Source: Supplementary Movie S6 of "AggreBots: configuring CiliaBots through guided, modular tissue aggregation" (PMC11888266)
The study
The authors grow spheroids from human airway basal stem cells that mature into tissues with cilia on their outer surface (CiliaBots). They join spheroids into larger shapes, use cells from different donors, and measure how the tissues behave on a flat surface.

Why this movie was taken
It films a UniBot, a CiliaBot made from one spheroid, whose cells carry CCDC39 mutations associated with primary ciliary dyskinesia (PCD), a disorder that can affect the structure and function of cilia. A companion movie shows a UniBot from non-diseased cells. Mature UniBots (21-28 days) were placed in flat-bottom 96-well plates and recorded in transmitted light at 5 frames per second; there is no fluorescent marker. The UniBot is darker than the background. Two panels show the same field: left, without overlay; right, with a red overlay, apparently the authors' tracking display, which draws the centroid path and, every 30 s, the major axis. Playback speed is not stated; no clock or scale bar is visible in the frames supplied.

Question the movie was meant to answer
Does a UniBot made from PCD cells change position or orientation over time, and if so, how?

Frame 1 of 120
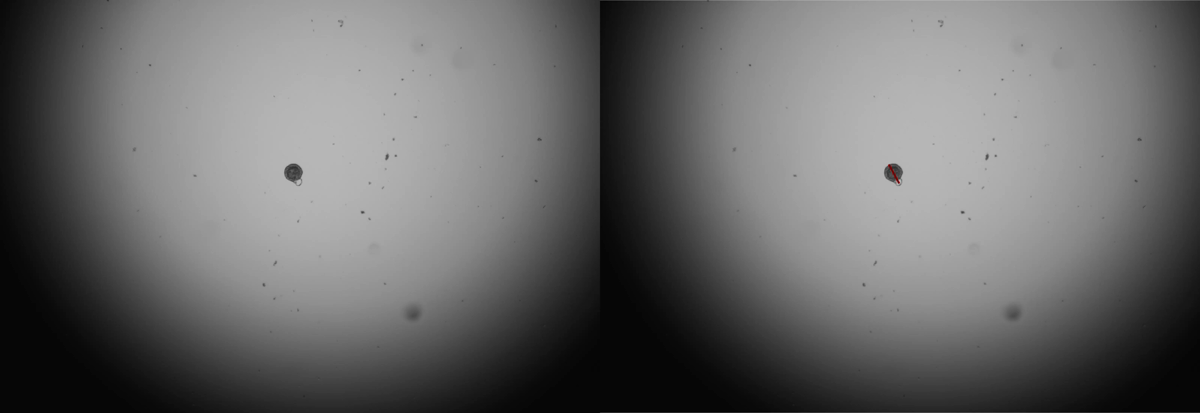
The UniBot is a living ball of airway epithelium, grown from one spheroid of basal stem cells, with its multiciliated cells facing outward into the medium. In healthy airway epithelium, dynein arms slide the doublet microtubules of each cilium to bend it, and the beat pushes fluid. On a free spheroid, the reaction to that push can move or turn the whole tissue, depending on how the ciliated patches are arranged and whether their forces cancel.

These cells carry CCDC39 mutations. From other work, CCDC39 pairs with CCDC40 as a ruler that sets the 96-nm repeat along the doublets; without it, inner dynein arms and nexin links are lost, microtubules become disorganised, and cilia beat with a stiff, low-amplitude, ineffective flicker (PMC11274998). The movie therefore asks whether such cilia still produce enough net force to move a tissue.

For now the UniBot is compact and nearly round, with a paler outer layer around a darker core, probably the epithelial shell around packed cells or a filled lumen. From one edge bulges a clear, thin-walled vesicle about two fifths as wide as the body. A smooth wall around an empty interior looks more like a fluid-filled epithelial cyst or large bleb than mucus or one shed cell, though this is a guess. The tracked major axis runs into it, so this protrusion gives an otherwise round body a visible orientation. Cilia are not resolved, and one frame cannot show whether they beat, so displacement and rotation will be the main readout.

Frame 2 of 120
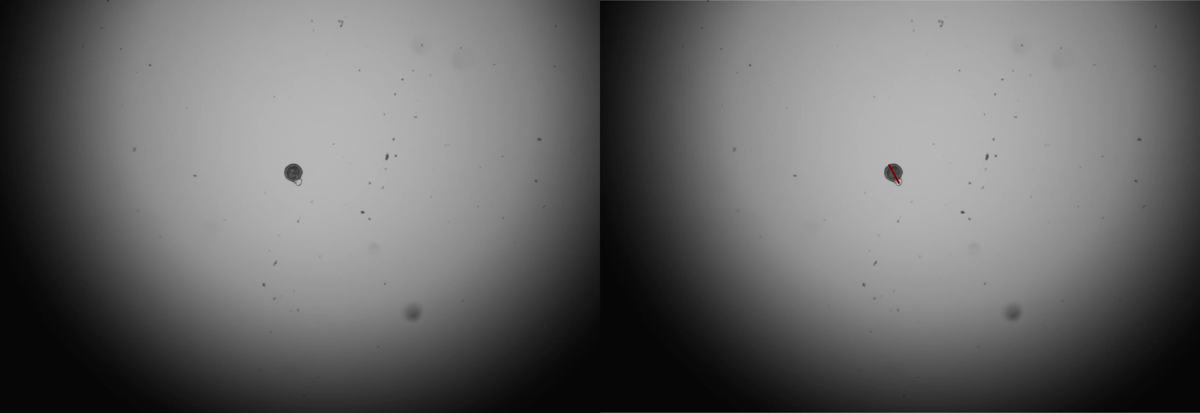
The UniBot neither moves nor turns detectably over this single frame step. Its body keeps its place relative to the specks scattered around it, and the translucent protrusion stays attached at the same angle, so the tissue has not rotated in the plane of view.

At this scale viscosity overwhelms inertia, so a spheroid moves only while its cilia, or a flow in the medium, are pushing it. The stillness therefore means that any net force or torque was too small to show over this interval. Stiff or immotile CCDC39-mutant cilia would fit, but so would beating patches whose forces cancel, or a tissue stuck to the well floor. The step is also probably too short to reveal slow drift, so this is a baseline rather than evidence of a motility defect.

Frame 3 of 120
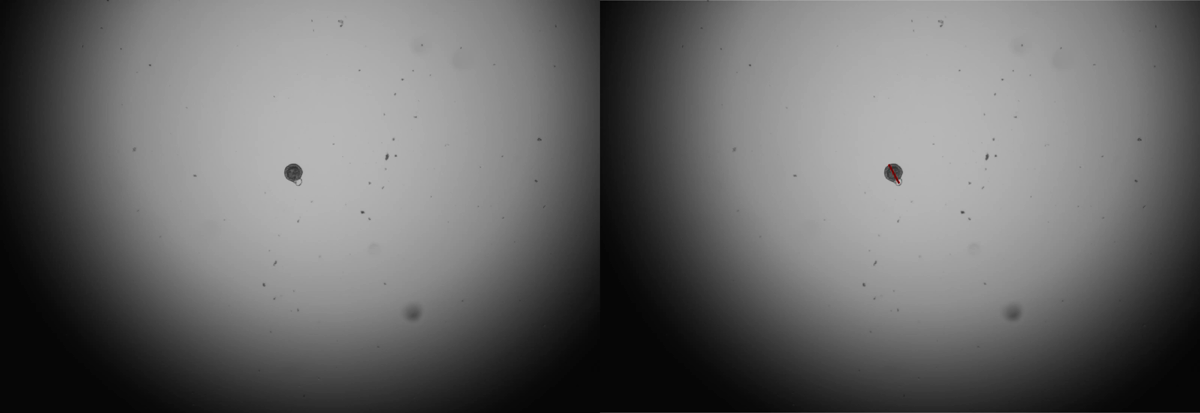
The UniBot again holds both its position and its orientation: the tissue has not shifted relative to neighbouring specks, and its translucent protrusion leaves the body at the same angle. Two successive steps without movement make it a little less likely that a brief pause was caught by chance, but they still cover only a small part of the recording.

The surroundings add a weak clue. Vigorously beating airway cilia would be expected to stir the nearby medium, yet the specks near the tissue stay put and the protrusion does not visibly sway or deform. That fits weak or uncoordinated beating by the CCDC39-mutant cilia, but the specks may be stuck to the plate, and the protrusion may be too stiff to report gentle flow. Adhesion to the well floor or cancelling ciliary forces therefore remain possible.

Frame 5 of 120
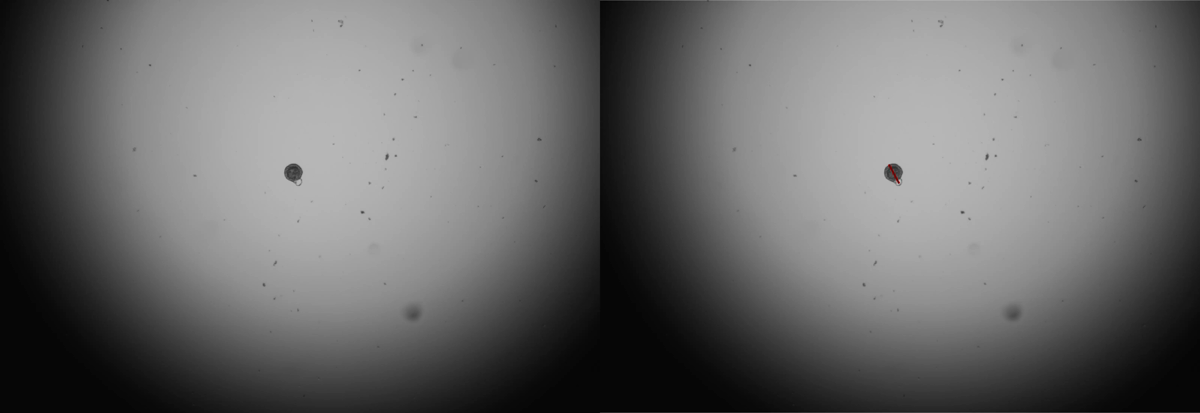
The UniBot still does not travel or turn: across these two frame steps the tissue keeps its place among the specks and its protrusion keeps its angle, with no back-and-forth wobble in between. The protrusion also keeps the same projected length and the mottling within the body looks unchanged, so the spheroid shows no obvious rolling out of the plane of view either, a motion that the centroid and major axis could miss.

Net ciliary force and torque therefore remain too small to move the tissue detectably. That still fits poor beating by CCDC39-mutant cilia but does not separate it from balanced forces or adhesion to the well floor. A loosely resting tissue with even slightly unbalanced beating should accumulate displacement over a longer stretch, so later frames will be more informative than this one.

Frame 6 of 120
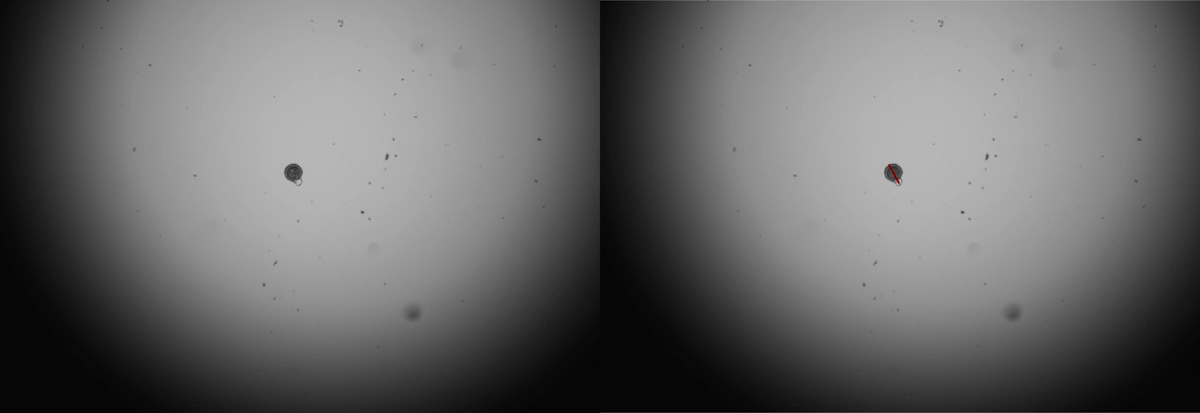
The UniBot stays put again: neither its position nor the angle of its protrusion changes detectably, so its cilia still produce no net push or twist large enough to move the tissue.

The specks far from the tissue are just as still as those close to it, in an unchanged arrangement. This weakens the clue I drew in frame 3: if distant particles are as quiet as near ones, stillness beside the tissue says little about whether the CCDC39-mutant cilia stir the fluid. The specks may be stuck to the plate, lie outside the medium, or move too slowly to show over so few frames. They exclude a fast flow across the whole well so far, but not a slow one. Poor beating, cancelling forces and adhesion to the well floor all remain possible.

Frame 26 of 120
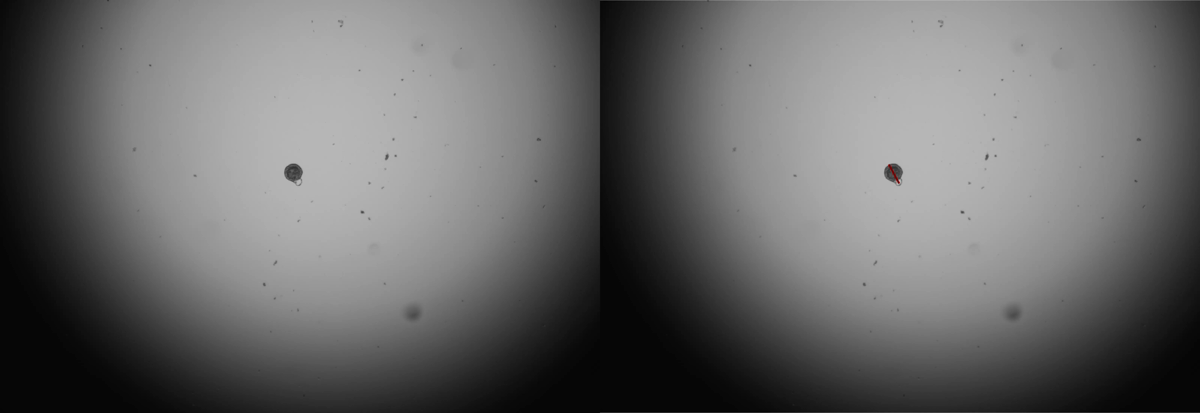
The UniBot has gained no net displacement or turn over this much longer stretch, although material around it has begun to move. Its body keeps its place, its protrusion leaves at the same angle, and the tracked centroid path has not grown beyond the body. Most nearby and distant specks, in contrast, have crept inward, typically by one to two percent of the tissue's diameter, while a few stay exactly still. An elongated speck two to three body widths away also appears to turn. So many specks are loose, and something slow, either fluid or particles sliding on the floor, is moving toward the middle of the field.

The creep does not tell whether the CCDC39-mutant cilia beat, because evaporation or thermal convection could cause it too. Nor does the tissue's stillness rule out active cilia. In healthy airway biobots, small round bodies with even ciliary cover often fail to travel, probably because their forces cancel (PMC10811512). Weak beating, cancelling forces and adhesion to the well floor all remain candidates.

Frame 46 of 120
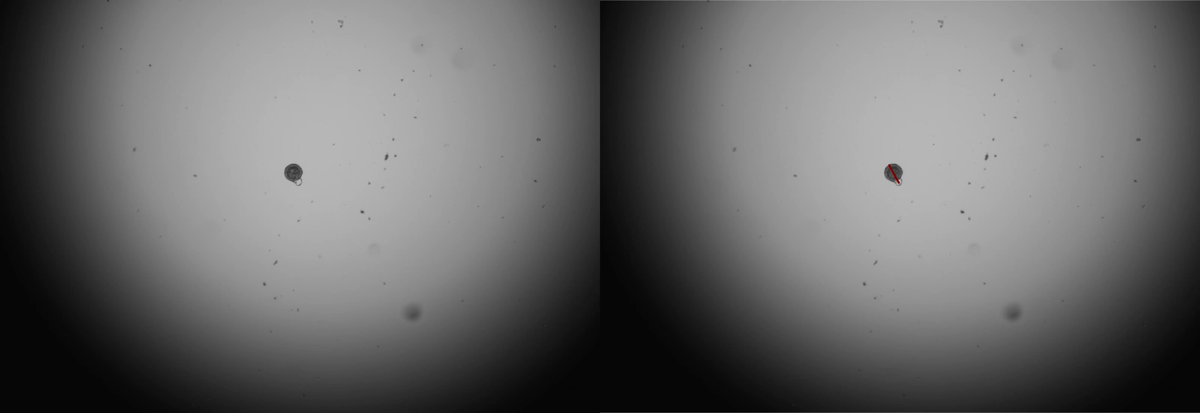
The UniBot is still parked: after another twenty frames its body sits in the same place, its protrusion leaves at the same angle, and the tracked axis still lies along the same line, so neither travel nor turning has built up. Around it the loose specks keep creeping inward, at about the same slow rate as before.

The tissue therefore stays put while small particles on several sides are carried or slide past. A dense spheroid resting on the well floor probably meets more friction than a speck, or is held by sticky mucus or adhesion, and a feeble beat from CCDC39-mutant cilia might not overcome that. The contrast also argues against slow creep of the tissue or brief bursts of ciliary drive that leave it displaced. Continued stillness adds little against stable cancellation of forces, since a fixed arrangement of ciliated patches could stay balanced throughout. Impaired beating remains a good fit, but is still inferred rather than seen.

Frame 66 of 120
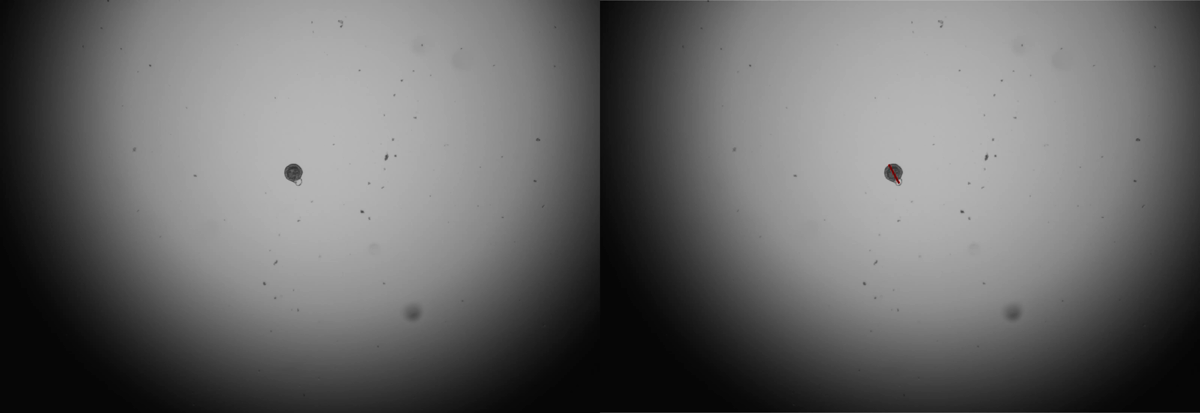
The UniBot remains stationary past the halfway point of the movie: the tissue keeps its place, its protrusion keeps its angle, and any axes drawn since the start still overlie one another as a single line. The loose specks continue to drift inward from several sides, by another one to two percent of the tissue's diameter, so the medium or the particles on the floor are not at rest even though the tissue is.

The epithelium also holds its form. Its outline stays compact and the protrusion neither enlarges, retracts nor detaches, so the tissue is not visibly swelling or breaking up, although this does not prove that its cells are healthy. One simple reading is that CCDC39-mutant cilia generate too little net force to overcome drag and contact with the floor. More stillness cannot separate that from adhesion or balanced forces; direct imaging of the beat, or gently dislodging the tissue, could.

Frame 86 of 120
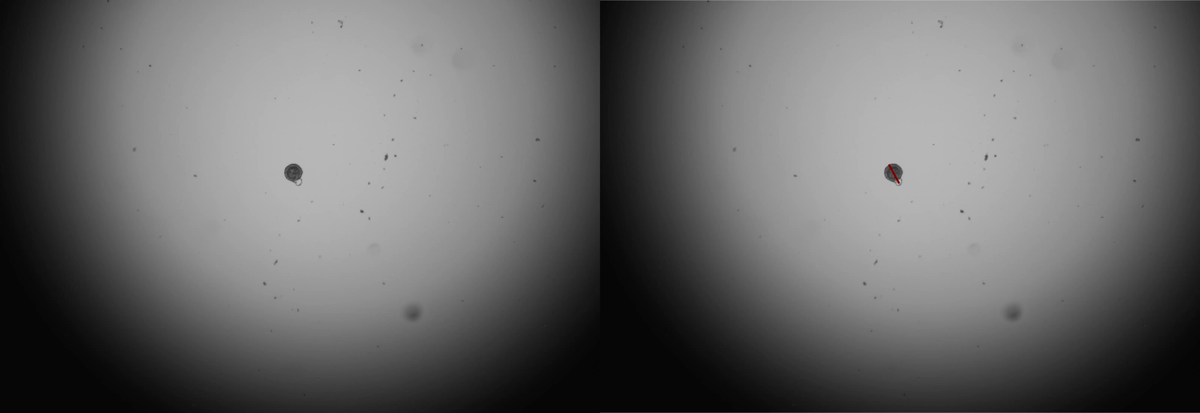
The UniBot still does not move or turn. The tissue holds its place while loose specks keep creeping inward around it, its protrusion leaves at the same angle, and the mottling inside the body is unchanged, so it has not rolled in place either. Its mutant epithelium is in the same mechanical state as twenty frames ago, with any ciliary drive below what is needed to shift it.

This persistence favours a stable cause over a temporary pause. A lasting CCDC39 defect in the axoneme would be one such cause, since it would weaken the beat for as long as the cilia persist. Firm contact with the well floor, or a fixed layout of patches whose forces cancel, would be just as lasting. The non-diseased UniBot in the companion movie, a body of similar size on screen, glides along a curve and covers more than three of its own diameters in 120 frames. General sticking to this kind of plate is therefore less likely, though this particular tissue could still be attached.

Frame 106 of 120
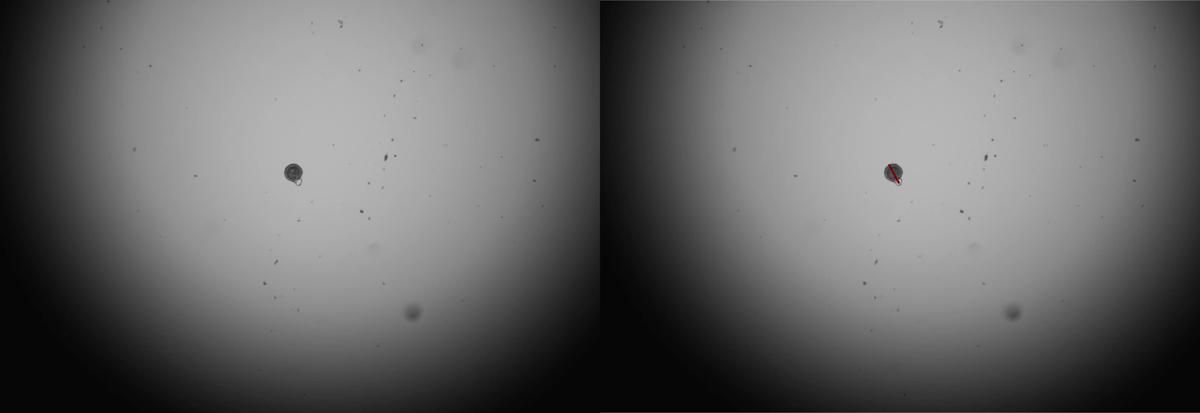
The UniBot still neither travels nor turns: late in the movie its body holds its place, its protrusion leaves at the same angle, and the tracked axis remains one short line across the tissue, while the inward creep of loose specks goes on at much the same pace. For this one spheroid, the answer to the movie's question is so far no detectable change in position or orientation.

One explanation I had not listed is too few outward-facing cilia. From other work, respiratory cells with CCDC39 variants do carry cilia, with a disorganised axoneme and a stiff, low-amplitude beat (PMC11274998), so a mature mutant spheroid is expected to bear them and lack an effective stroke. This movie cannot confirm that, because the cilia are unresolved and a poorly differentiated tissue would look just as still. Staining for ciliary acetylated tubulin would test it, while high-speed imaging would show whether any cilia beat.

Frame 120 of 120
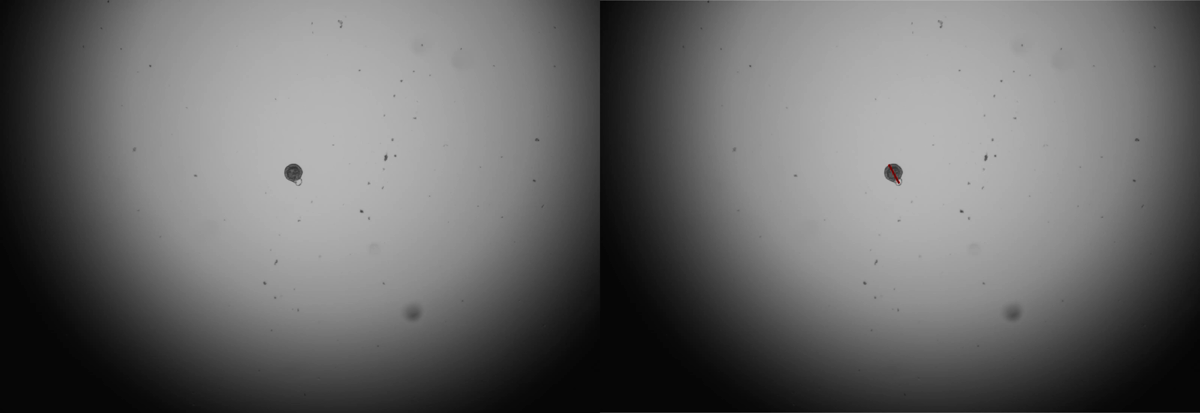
The UniBot ends the movie where it began, with no detectable travel or turning. Over this last, shorter interval the body keeps its place, the protrusion leaves at the same angle, and the tracked axis is still one short line. Since the start, the loose specks have crept inward by about seven percent of the tissue's diameter on average, and the fastest by about sixteen percent, while the tissue has moved by less than one percent.

The best-supported mechanical conclusion is that the mutant epithelium never produced enough net ciliary force or torque to overcome drag and contact with the floor. Loss of CCDC39 function offers a plausible molecular cause, but the movie does not show it: adhesion, balanced forces or sparse cilia would look the same.

If the cilia are indeed ineffective, such a spheroid could probably serve as a passive module. Joined to a non-diseased spheroid, it would add drag without thrust, leaving active cilia on only part of the combined surface and so biasing how the whole tissue moves.

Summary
A UniBot is a ball of airway epithelium that can move only if its outward-facing cilia make an unbalanced push or twist, because viscosity stops any coasting. From other work, CCDC39 helps set the 96-nm repeat of the ciliary axoneme; its loss removes inner dynein arms and nexin links and leaves a stiff, low-amplitude, ineffective beat (PMC11274998).

This tissue stayed in one mechanical state from frame 1 to frame 120. Its body moved by less than one percent of its diameter and turned by less than one degree, its thin-walled protrusion kept its angle and length, and its outline stayed compact. The surroundings were not still: most loose specks crept slowly inward from several sides. Elapsed time is not shown, but in three other movies from the study the 30-s axes appear every 20 frames; if this movie was exported alike, it covers about three minutes.

The mutant epithelium therefore produced too little net drive to overcome drag and contact with the floor. Cilia and their beat were never resolved.

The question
No: this PCD UniBot showed no detectable change in position or orientation. The movie answers that clearly for this one tissue. Frames 1, 5, 26, 86 and 120 show the same body position, protrusion angle and single tracked axis line, with no excursions found between them. The non-diseased UniBot in the companion movie travels more than three of its own diameters along a curve in the same number of frames, so motion of that kind would have been obvious here.

Why the tissue stayed still is not answered. Ineffective CCDC39-mutant cilia are a good fit, but adhesion, balanced forces or sparse cilia would look alike. About half of healthy airway biobots in another study never moved although most had cilia, and small, evenly ciliated spheres were over-represented among the non-movers (PMC10811512). Replicate tissues from both genotypes are needed to attribute the stillness to the mutation.

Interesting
First, the specks converge. Nearly all that move go inward, by about seven percent of the tissue's diameter on average and sixteen percent at most, starting before frame 26 and continuing at a steady pace, while others stay fixed. Neighbours move by different amounts, so a focus or magnification change does not explain it. The centre of convergence lies within a few body widths of the tissue, and specks near the tissue move no faster than distant ones, which argues against suction by its cilia and fits slow convection or evaporation better. The companion movie shows no such convergence. That the drift is real has high confidence; its cause, low. Tracer beads, with and without a spheroid, would test it.

Second, the tissue holds still while loose particles pass, and sends no visible cell sheet onto the plate. Attachment by broad cell spreading is therefore unlikely, though weight, mucus or a small contact could hold it; confidence is moderate. Gentle flow or mucolytic treatment, followed by renewed tracking, would test this.

Third, the protrusion is a clear vesicle with a thin wall, about two fifths as wide as the body, and it persists without visibly swaying or detaching. It looks more like a fluid-filled cyst or large bleb than mucus or a shed cell. Its persistence is clear, its identity a guess. Membrane, nuclear and tight-junction staining would show whether its wall is epithelium, and osmotic challenge whether it is fluid-filled.

